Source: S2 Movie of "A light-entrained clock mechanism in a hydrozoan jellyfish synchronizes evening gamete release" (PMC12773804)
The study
The authors work with Clytia sp. IZ-D, a jellyfish from the Pacific coast of Japan, reared in the laboratory as clonal strains. They change light-dark cycles and temperature and observe when females and males spawn, and they test how isolated oocytes respond to a maturation-inducing neuropeptide.

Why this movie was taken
It belongs to the male part of the description of spawning, alongside a similar movie of a female gonad. One gonad isolated from a male jellyfish is filmed in a single panel, by light microscopy against a dark background. No fluorescent marker or drug treatment is mentioned. The male strain used in the study is D-A3, normally kept at 21°C in 12 h light/12 h dark; the conditions for this particular movie are not stated. The time-lapse covers 50 min of real time; the frame interval is not given. According to the caption, on-screen captions give elapsed time, counted from a zero point set by the authors rather than from the light stimulus. Scale bar 0.5 mm.

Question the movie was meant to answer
Does an isolated male gonad release sperm, and if so, when, from where and for how long?

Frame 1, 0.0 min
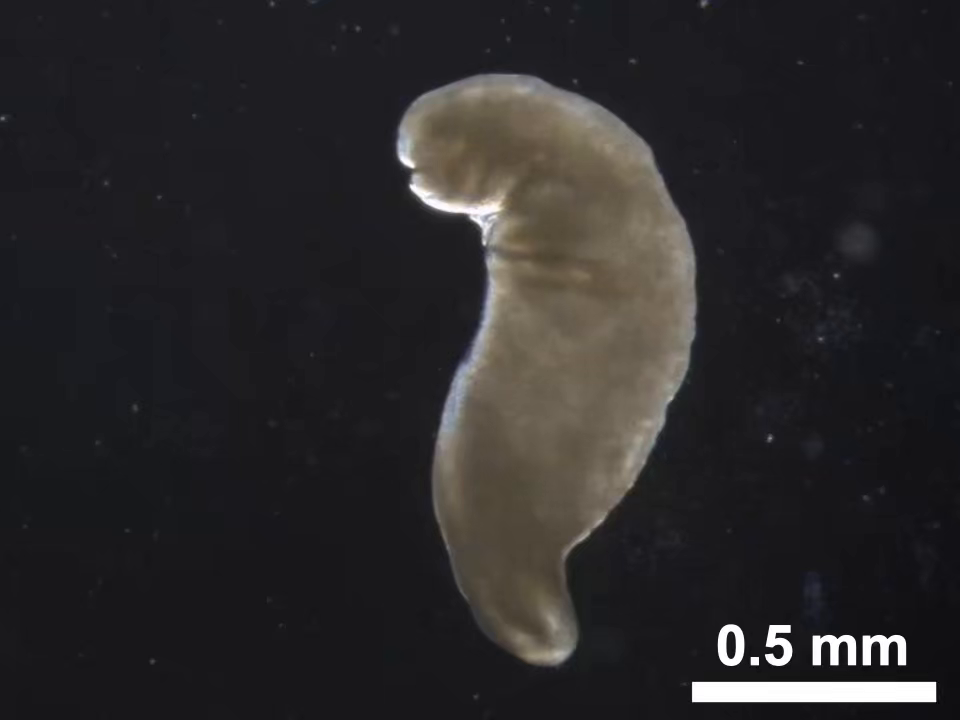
The testis of this jellyfish is a self-contained spawning organ, and at this moment it appears to be holding its sperm. In the related *Clytia hemisphaerica*, the gonad has a thin outer ectoderm and an inner endoderm continuous with the radial canal, with germ cells developing between them. Neurosecretory cells in that gonad ectoderm sense light changes and secrete the maturation-inducing neuropeptide, which triggers spawning in both sexes. An isolated gonad could therefore carry both the timing machinery and the gametes, and the movie tests whether this one can release sperm without the rest of the animal, and whether sperm leave through one opening or across the surface.

The piece is about 1.2 mm long, with a paler, translucent rim, probably ectoderm, around a dense interior that scatters light, as expected of packed spermatogenic cells, although single cells are not resolved. Its outline is continuous apart from a notch and folds on the concave side. The bend and transverse creases probably reflect contraction of epithelial muscle or curling after dissection. No plume leaves the surface. The sparse specks nearby, including a faint patch off the convex side, cannot be identified as sperm, so whether the trigger has already acted inside is unknown.

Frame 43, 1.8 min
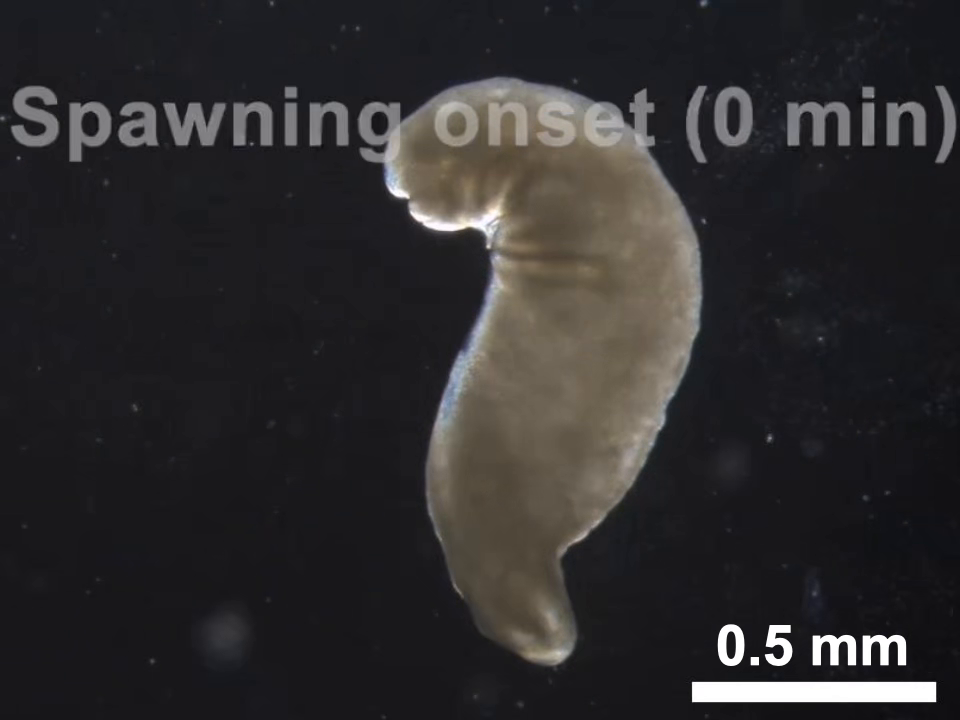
The testis has probably begun to release sperm, very sparsely. The authors' spawning-onset caption, their zero, appears within the first seconds and is fading by 1.8 min, so this whole interval belongs to onset and my earlier reading that it was holding its sperm needs softening. Beside the flank near the hooked end, fine grains gather from about 1 min into a loose, shifting patch that had not been there at the start. No thread joins it to the wall and the outline stays continuous. A hydrozoan sperm head is only a few micrometres long, close to the resolution here, so these grains could be sperm or small clumps of them. The fainter patch off the middle of the flank keeps its place, as settled debris would.

The testis itself moves slightly. Its hooked end shifts outward by roughly 25 µm and the organ becomes marginally broader, while the transverse creases persist. This gradual change fits a slow change in epithelial muscle tone, though slight drift or rotation could contribute. Whether such movement helps expel sperm cannot be judged yet. The dense interior shows no clear loss of scattering, so most of the sperm store is probably still inside.

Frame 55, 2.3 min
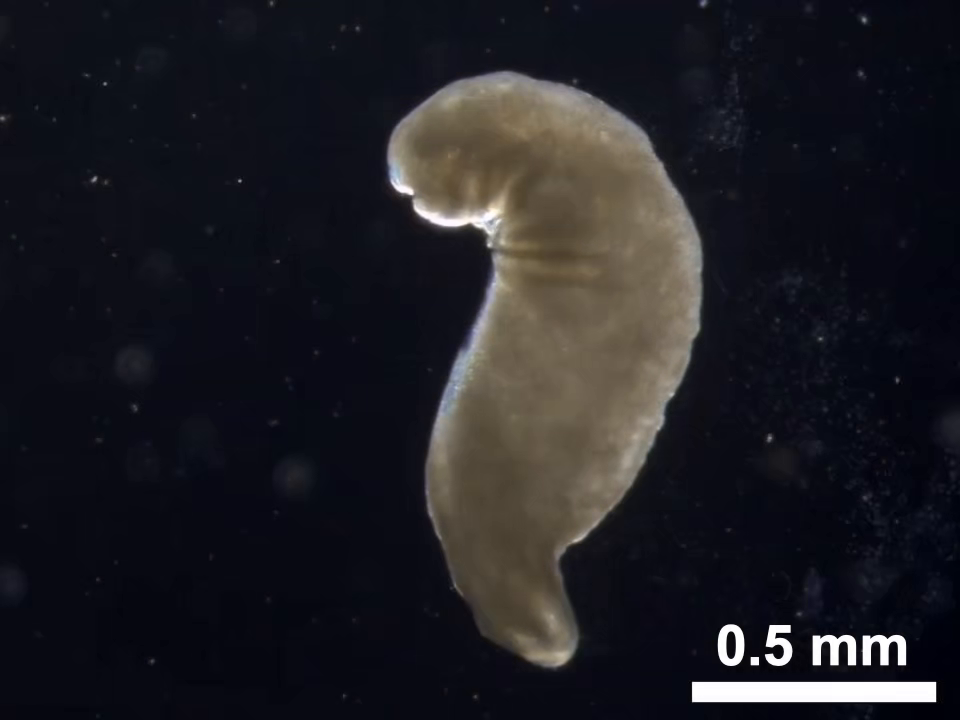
The testis has probably begun to shed more sperm, still sparsely: the water off its convex side now holds several times as many shifting fine grains as during the onset caption, while the concave side gains only a few specks and soft discs, probably out-of-focus particles. Changing exposure exaggerates this rise, but the specks differ in position from frame to frame, so some material is moving. The patch off the middle of the convex flank was there from the start and stays put, so it is probably settled debris. The moving grains could be sperm or small clumps of them; at this resolution neither heads nor tails identify them.

No stream links them to a pore or tear. Their bias to one side hints at release from the convex flank, although swimming or water currents could carry sperm there from elsewhere. The testis itself barely moves, its creases persist and its interior stays dense, so no strong squeeze accompanies this early phase and most sperm probably remain inside.

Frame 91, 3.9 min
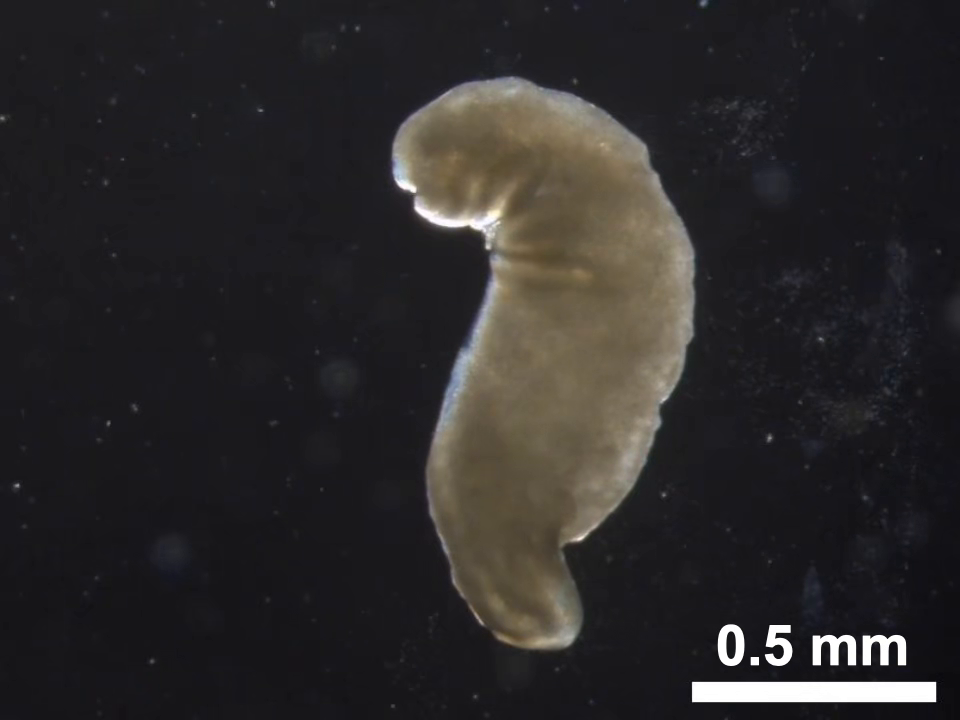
The testis tightens slowly, and a faint trail of grains gives the first hint of where its sperm leave. The organ becomes about 3% shorter (roughly 35 µm), its tapered end grows blunter, and its convex wall draws in by about 15 µm and turns faintly scalloped. Because this develops gradually while the notch and creases stay in place, weak tonic contraction of epithelial muscle is the likeliest cause; a small tilt or some loss of contents could contribute. The interior remains dense, so most sperm are probably still inside.

Shedding has not clearly intensified. Off the mid-flank, shifting grains only regroup into looser patches. Near the hooked end they draw into a compact cluster, and at about 3.6 min a thin, faint line of grains runs from that cluster back to the flank of the hook. It lasts only seconds, so this could be a brief trickle from an outlet there or grains drawn out by flow past the tissue. Several soft discs off the concave side drift together with similar spacing late in the interval, fitting bulk water flow or an optical pattern better than independently swimming sperm.

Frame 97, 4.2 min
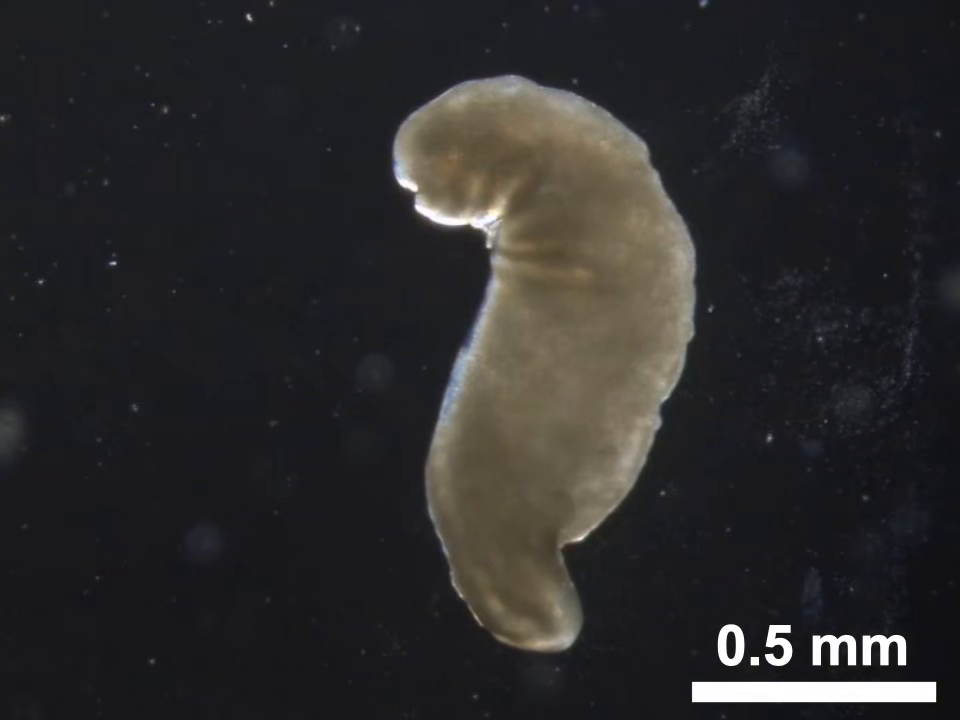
The testis holds its new shape while the water carries the material around it, so over these roughly 20 seconds the slow tightening has paused and release has not visibly strengthened. The organ's length, scalloped convex wall, notch and creases are essentially unchanged, and its interior remains dense, which suggests that most sperm are still packed inside.

The soft discs on both sides travel in the same general direction, from the concave toward the convex side. Those off the concave side cover about 70 µm, near 4 µm/s, and those beyond the convex side move less. Such shared, steady motion points to out-of-focus particles in a slow bulk current, making the optical-pattern alternative in my last note less likely. Convection or epithelial cilia might drive the current.

The grain cluster near the hooked end is drawn into a slanting strand, probably by uneven flow. If these grains are sperm, currents are already redistributing them, so their position cannot reveal the exit site; no strand reaches the testis wall.

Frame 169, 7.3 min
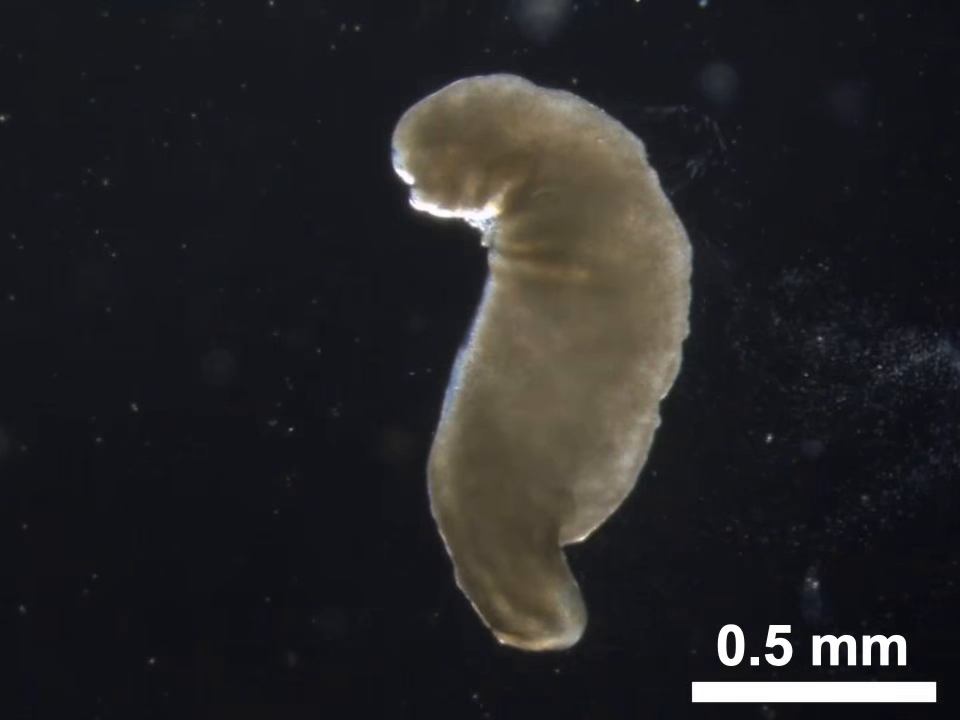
The testis is now probably releasing enough sperm for them to collect in currents off its convex side, and it probably does so through that flank. The fine grains there gather into a broad cloud by about 5 min, then are drawn into a forked strand near 6.8 min and a denser band beyond the convex wall by 7.3 min. This repeated reshaping within half a minute fits bulk flow stretching and folding a suspension. Sperm may also be swimming, but individual paths cannot be followed. The patch off the mid-flank keeps its place throughout, so some material has probably settled on the dish.

Thin threads of grains now reach the wall. At 4.3 min one meets the flank near the hooked end, and from about 5.0 min another runs outward from the hook's flank, fades and returns at nearly the same spot. At 6.4 min a longer strand curves from the mid-flank into the main cloud. A root that recurs while the far grains shift favours a local outlet over chance alignment in the flow, although no pore is resolved and mucus could anchor such threads. The testis wall barely moves and its interior stays dense, so the output needs no visible squeeze and probably represents a small part of the store.

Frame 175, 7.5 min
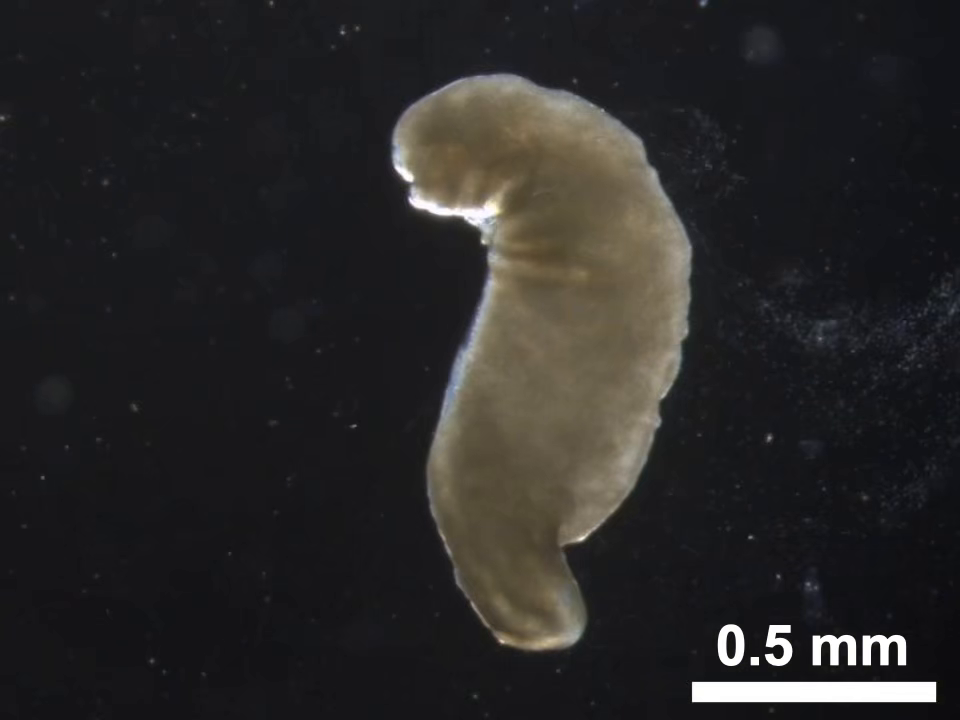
The testis keeps its shape while surrounding currents rework the probable sperm suspension, so this short interval shows mostly transport rather than a clear rise in release. The thread leaving the flank near the hooked end breaks away from the wall and loosens into a granular patch within seconds, and only a faint line links it back by 7.5 min, so supply there is probably momentary. Farther out, the dense band is drawn into a sagging, curved strand, whereas a few specks stay fixed, probably on the dish.

Out-of-focus particles on both sides move about 100 µm or more along a shared course, so the bulk flow seems faster than around 4 min. The patch by the flank is not swept away with them. Slower water near the tissue, or continued supply of sperm from that flank, could keep it there; no pore is resolved.

The creases, scalloped wall and dense interior are unchanged, so visible contraction is not driving this redistribution and most sperm probably remain inside.

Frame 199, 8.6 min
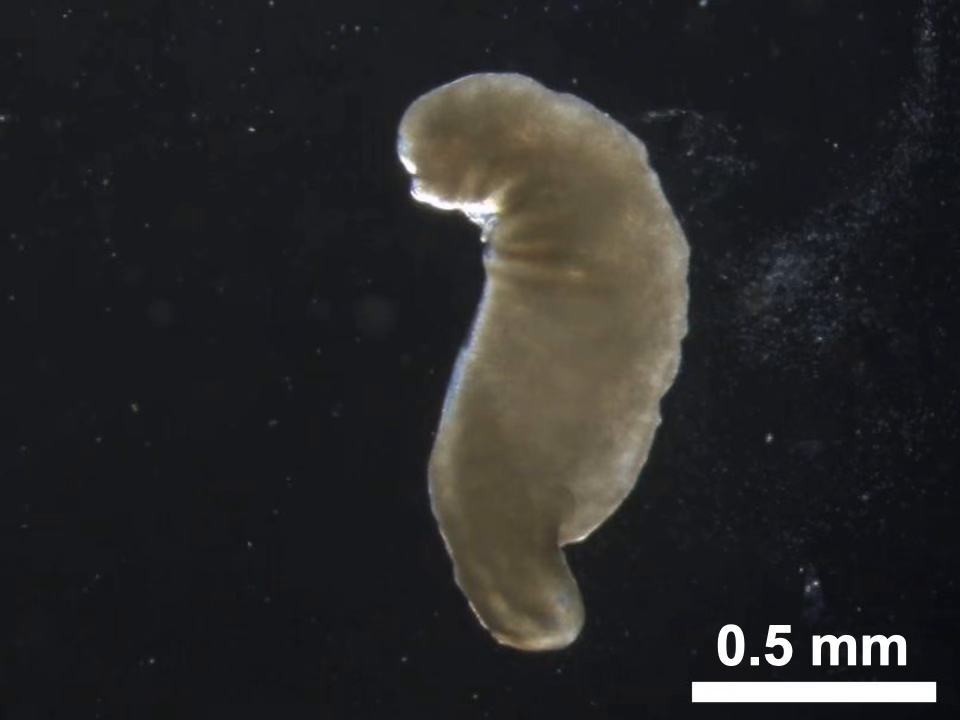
The testis keeps shedding sperm through at least one localized site on its convex flank, and the stream there becomes steadier. Near the hooked end, a thin thread of grains meets the wall, runs outward for roughly 130 µm and spreads into the granular patch. Its root stays put for about a minute, where threads also rose earlier, while the far end bends and breaks up, as expected of a steady trickle carried off by current.

A second faint strand briefly links the mid-flank to the main cloud near 7.9 min, and another short one appears there at 8.4 min, which fits a second, perhaps intermittent outlet. No pore is resolved, and mucus trapping sperm, or flow leaving the surface, could also make such threads.

The cloud grows denser close to the mid-flank while its outer arm sweeps toward the hooked-end side. An out-of-focus particle crosses at about 10 µm/s, so flow still shapes the cloud. The testis hardly changes shape and stays dense, so release is slow and needs no visible squeeze.

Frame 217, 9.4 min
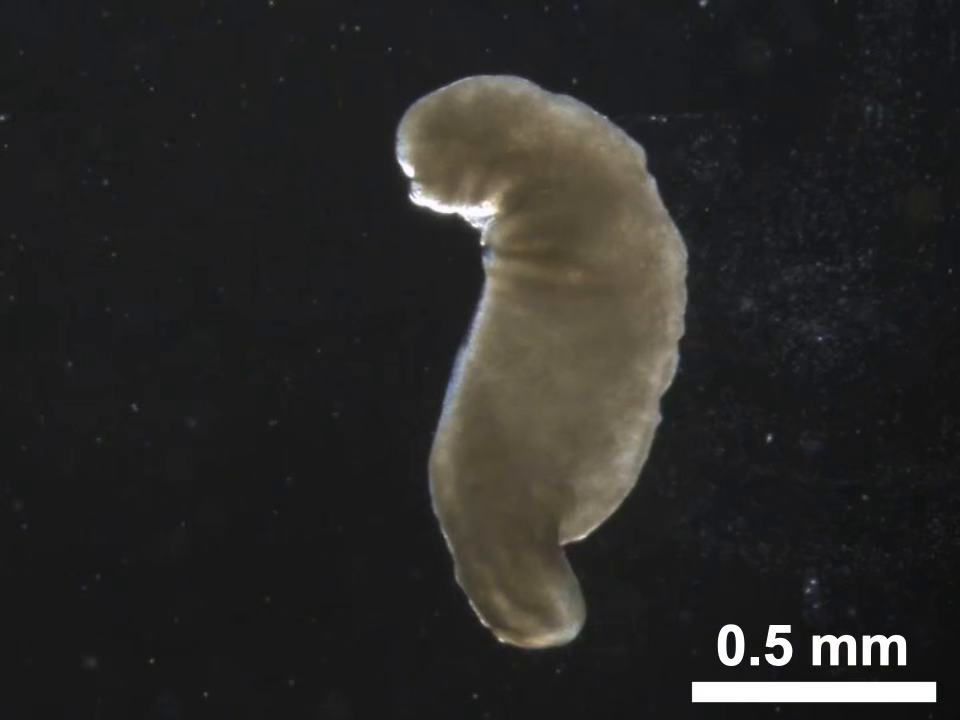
The testis keeps feeding a thin stream from the convex flank near its hooked end, which strengthens the case for a localized outlet there. The thread's root stays at the same part of the wall while its outer course changes from a bent, broken strand to a nearly straight line, reaching roughly 250 µm by 9.4 min. Brighter clumps of grains appear along it near 8.8 and 9.1 min, with thinner stretches between, so sperm probably leave in small pulses, although uneven flow could bunch a steady trickle.

Farther out, the main cloud loosens and its long outer arm breaks up into scattered grains, as expected if mixing, perhaps helped by swimming, now disperses sperm faster than they are supplied. The possible mid-flank outlet gains no clear support, since no strand joins the wall there.

The testis shortens by only about 10 µm, too little to separate from drift, and its interior stays dense; release still needs no visible squeeze.

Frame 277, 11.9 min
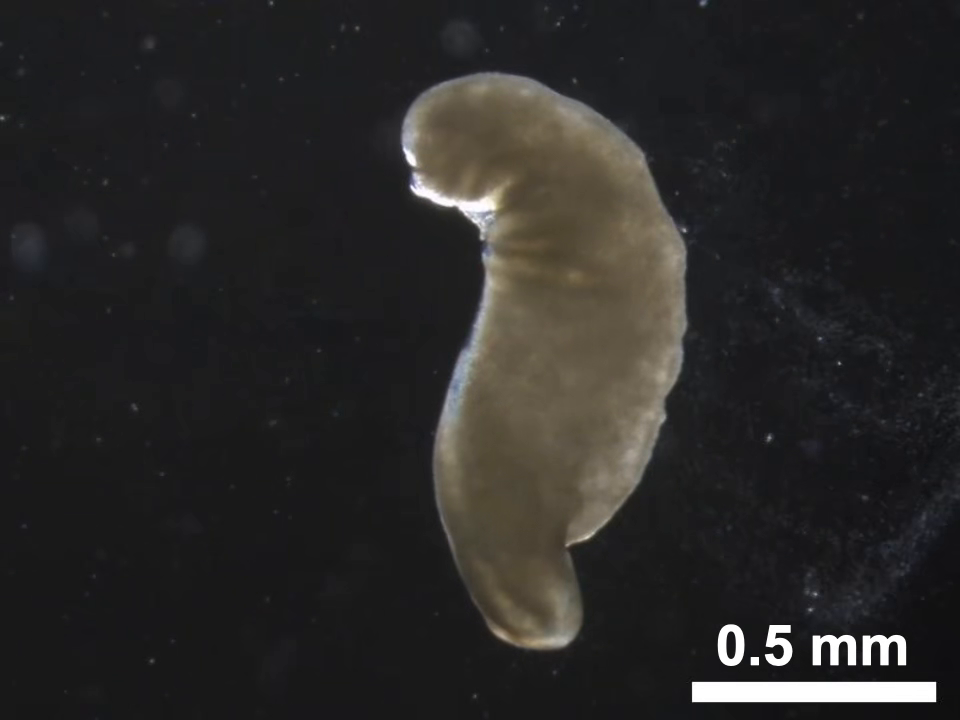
The testis still appears to be shedding sperm about 12 min after the authors' onset mark, but the stream near its hooked end weakens and becomes intermittent. A granular patch forms near its root at about 10.2 min and then thins; a fainter thread returns at about 10.8 and 11.4 min and is gone by 11.9 min. This is expected if supply falls or comes in pulses, although a shifting current could also break up the thread.

Grains beyond the flank are probably sperm already released. They are drawn into a slanting strand that begins near the lower convex wall at about 10.6 min, then regroup into patches and a broad curved band farther from the testis by 11.9 min. This fits advection, and the strand's brief approach to the wall is too weak to establish another outlet. One out-of-focus particle passing the tapered end travels at roughly 8 µm/s, so bulk flow continues.

The hooked end flexes slowly, outward by about 20 µm until 10.2 min and then inward by about 30 µm until 11.5 min, while the opposite end stays put. Such a to-and-fro fits changing tone in epithelial muscle better than drift. It does not match the stream's comings and goings in any obvious way, and the interior remains dense, with no visible emptying.

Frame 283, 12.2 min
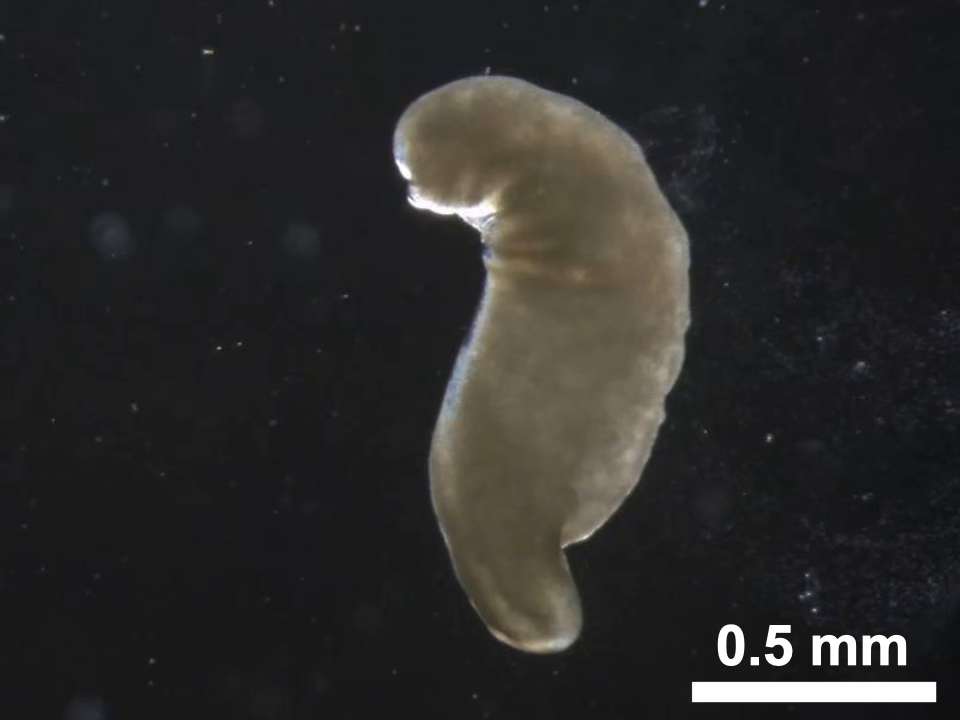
The testis probably lets out another brief pulse of sperm from its convex flank near the hooked end, so the lull in my last note looks like intermittent release rather than a lasting decline. No thread is visible there at 12.0 min. At 12.1 min a fine strand meets the wall and reaches about 200 µm outward, and by 12.2 min only a loose granular patch remains beside the flank. Appearance within about six seconds implies roughly 30 µm/s, faster than the particle drift measured so far, so sperm may be pushed out locally or swept off by surface cilia. A strand swinging into focus would look equally sudden.

Farther out, the curved band of grains loosens and scatters, as mixing would do. The out-of-focus particles change direction together, suggesting unsteady flow.

The hooked end shifts by about 15 µm and the convex wall bulges marginally, with no squeeze or loss of interior density accompanying the pulse.

